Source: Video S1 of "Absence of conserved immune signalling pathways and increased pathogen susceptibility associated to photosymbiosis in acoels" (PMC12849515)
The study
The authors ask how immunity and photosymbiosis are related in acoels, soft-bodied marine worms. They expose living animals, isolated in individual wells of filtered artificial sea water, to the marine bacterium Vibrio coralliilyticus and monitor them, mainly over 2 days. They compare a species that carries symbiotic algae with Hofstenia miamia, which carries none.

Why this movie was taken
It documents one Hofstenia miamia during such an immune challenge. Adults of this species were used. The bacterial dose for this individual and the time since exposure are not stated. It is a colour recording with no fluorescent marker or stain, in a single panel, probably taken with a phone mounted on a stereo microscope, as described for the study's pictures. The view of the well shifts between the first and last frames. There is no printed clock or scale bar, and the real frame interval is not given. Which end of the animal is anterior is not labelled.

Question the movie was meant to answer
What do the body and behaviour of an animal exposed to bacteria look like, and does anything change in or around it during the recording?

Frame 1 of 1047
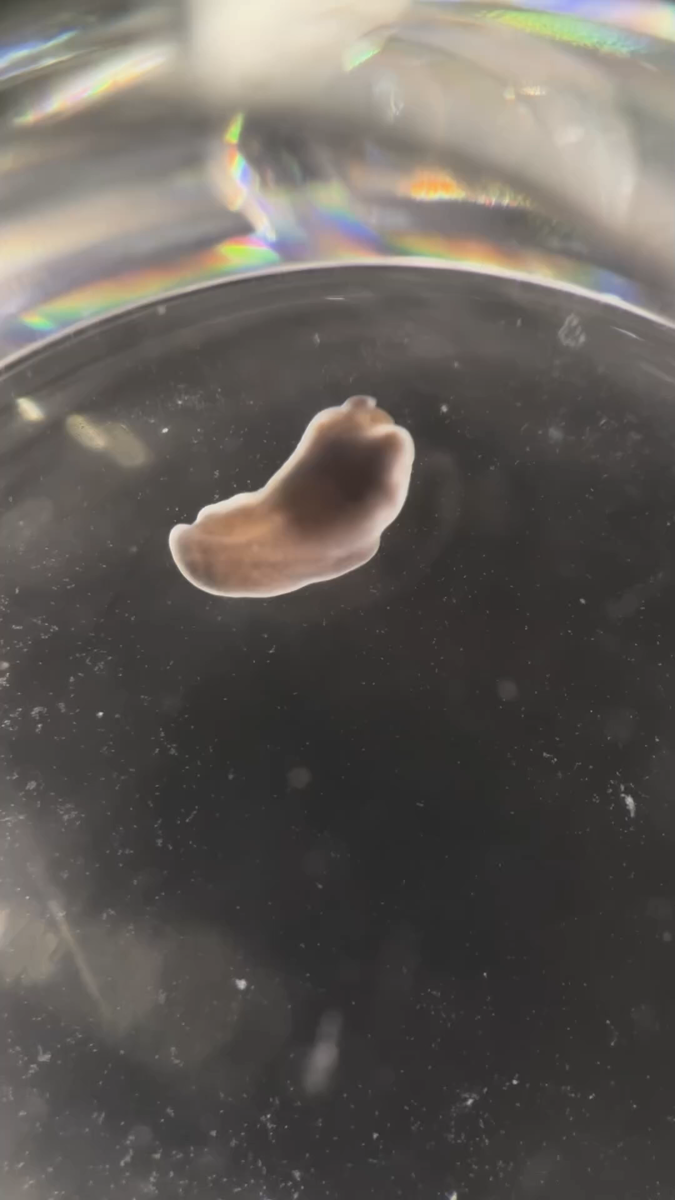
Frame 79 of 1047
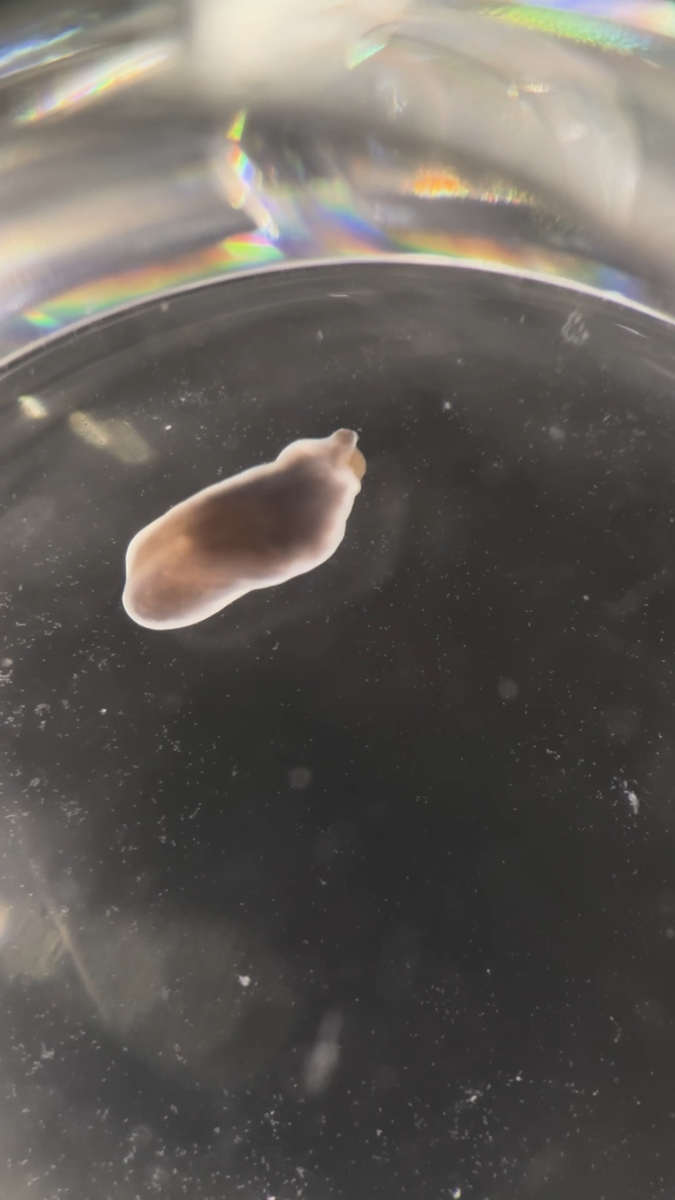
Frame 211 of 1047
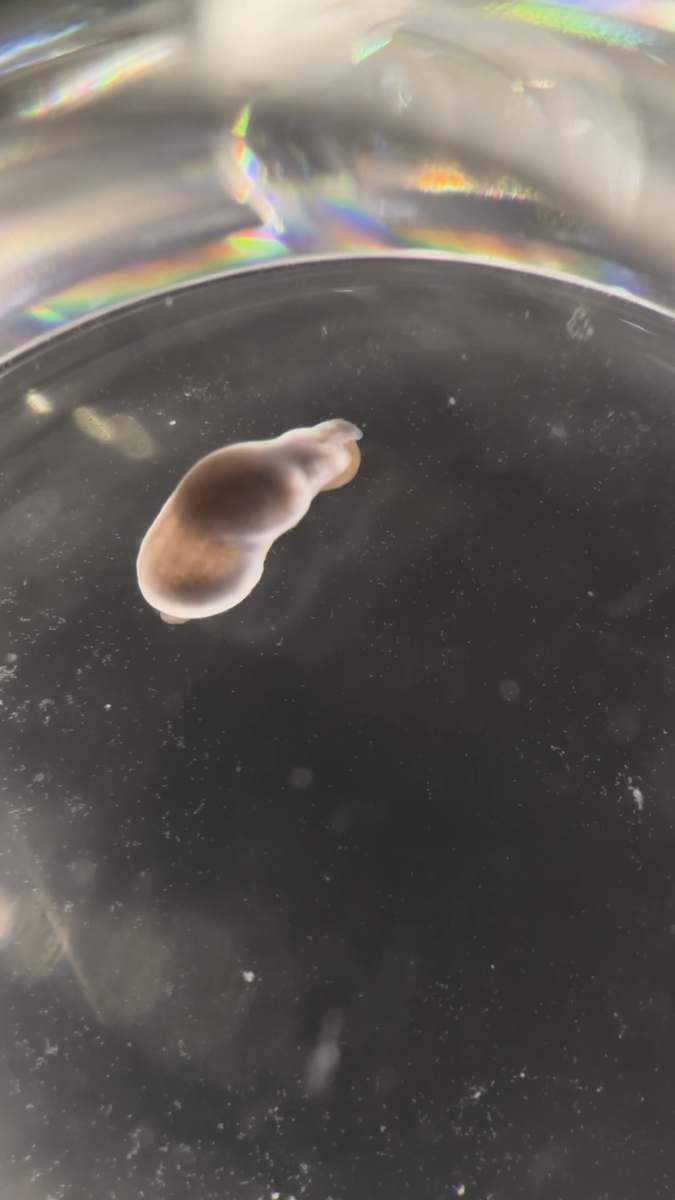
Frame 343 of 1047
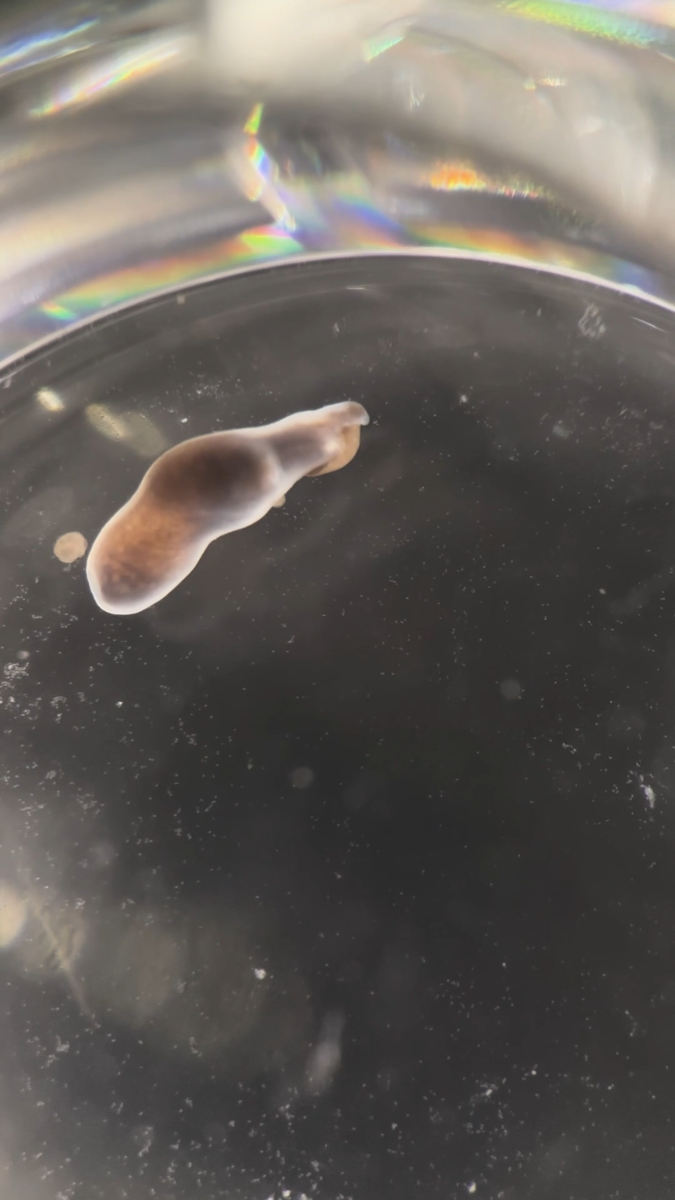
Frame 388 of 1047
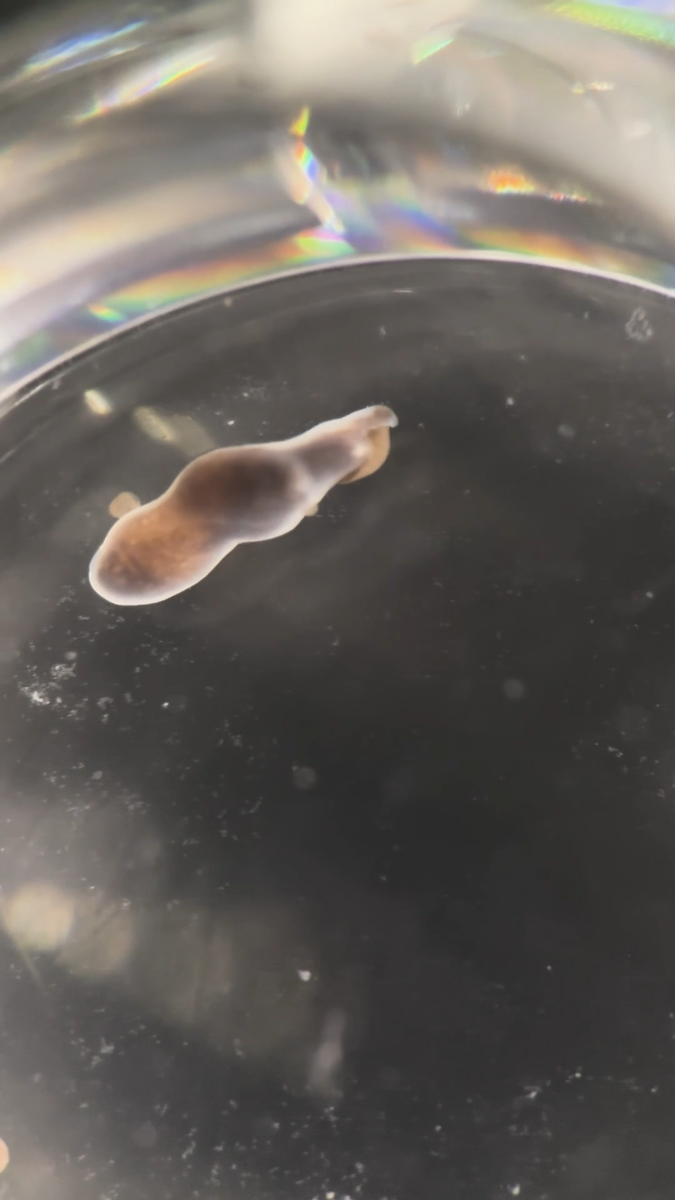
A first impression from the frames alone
A persistent tan bulge, possibly herniated or everted tissue and not only a stuck pellet. Seen: the bulge is present from frame 1. It keeps its place beside the knob through squeezing, a near U-turn and a tight loop. It is increasingly uncovered, and by 985-1015 it is a smooth rounded mass with a dark crease at its base. In several frames (about 537-597 and 836-895) similar tan tissue seems to run into the tail base between the knob and the dark mass. Inference: continuity with internal tissue would suggest a local rupture, a hernia or an outgrowth during the challenge. A pellet or egg held by mucus remains possible. There is no clear sign of growth, because greater exposure alone could explain the change.

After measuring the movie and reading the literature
Worm's tail bulge looks like pushed-out tissue
In one bacteria-exposed Hofstenia worm, a tan bulge stays beside the tail tip for the whole recording and, where its base can be seen, looks joined to the tail rather than stuck on; the authors already mention it as a sphere appearing from the posterior end.

The decisive tests are missing: no section, no rinsing, no onset, no unexposed worm. What follows concerns one bulge on one animal.

Hofstenia miamia has no anus; waste leaves by the mouth (source paper), and so do eggs (PMC13004597). A tan mass beside the tail tip therefore has no ordinary exit to explain it, and the question is whether it is stuck on or part of the worm.

The mass is real: seen in 33 of 33 sampled frames from 1 to 1045, on the same side of the tail knob, through a squeeze, a turn and a tight loop. Its visible area follows pose and shows no steady growth. The first reader was right on both points.

The movie holds its own comparison. A tan ball appears from under the front end at about frames 195-219, shifts along the flank and is left behind. Where it lies against the worm, a bright body edge separates the two in 13 of 13 frames measured. The same measurement on the bulge finds no edge in 16 of 33 frames, every sampled frame from 537 on, and a weak one in 3. It finds a clear edge in 14 of 33, all at or before 479. In many of those earlier frames the tail overlies the bulge, so the edge may be that of the tail above it, but they count against continuity and fit a separate disc. Close views at 463-533 and 975-1009 show a dark slit with tan on both sides at the bulge's base.

The best reading, at about 0.6, is tissue continuous with the inside of the tail, pushed out at a weak or broken spot. A ball held in a hollow of the tail is the main rival, about 0.25, because a hollow could hide the edge. A healed lobe is about 0.1; an egg is unlikely. Rupture, kind of tissue and bacterial cause are untested. Two particles that become visible behind the bulge at 589-603 may have been shed or just uncovered.

The authors have reported it: in one individual 'a sphere appeared from the posterior end of the body', citing this video, which they also read as tissue disruption. Figs 2, 5 and 8 and the searched supplements do not show or count it. Left over is a small description: the sphere is out from the first frame, never detaches, and shows no edge at its base in about half the frames. Rinsing, sectioning and counting bulges in control wells would settle it.

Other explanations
(1) Pellet, egg or tissue ball held by mucus in a hollow of the tail: for, edge in 14 of 33 frames, disc-like look at 239-389, colour near the loose ball; against, no edge in 16 of 33, no slip through the loop, slit with tan on both sides. About 0.25.
(2) Healed lobe, old injury or regenerative outgrowth: for, smooth, stable, attached; against, lacks the white rim of the rest of the body. About 0.1.
(3) Egg being laid through the body wall: known in some other acoels, but H. miamia was seen to lay exclusively through the mouth (PMC13004597). About 0.02 for the bulge; open for the balls released at the front.
(4) Fold or optical artefact: same colour from many poses. About 0.03.
Growth during the recording: not supported.

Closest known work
Nearest: the source paper PMC12849515 (opened in passages), same animal and same posterior sphere, read as tissue disruption; left as new is only that the sphere is already out at frame 1, stays attached to the end, and shows no edge at its base in 16 of 33 frames. PMC13004597 (opened in passages): H. miamia lays through the mouth, body-wall breaks serve egg laying in some other acoels; no posterior hernia in the passages read. PMC5662612 (opened in passages): wound-site blastemas in H. miamia; no hernia found there. Title and abstract searches gave nothing closer.

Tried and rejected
Growth or progressive eversion: area follows pose, and leaking masks were dropped. Duplicate frames: none. Colour as proof of internal origin: rejected, the loose ball is similar. Continuity in every pose: rejected, 14 of 33 frames show an edge. A fragment budding off at 597: uncovering from under the worm fits equally. A small tan nub on the flank at 179-451 was not tracked continuously.

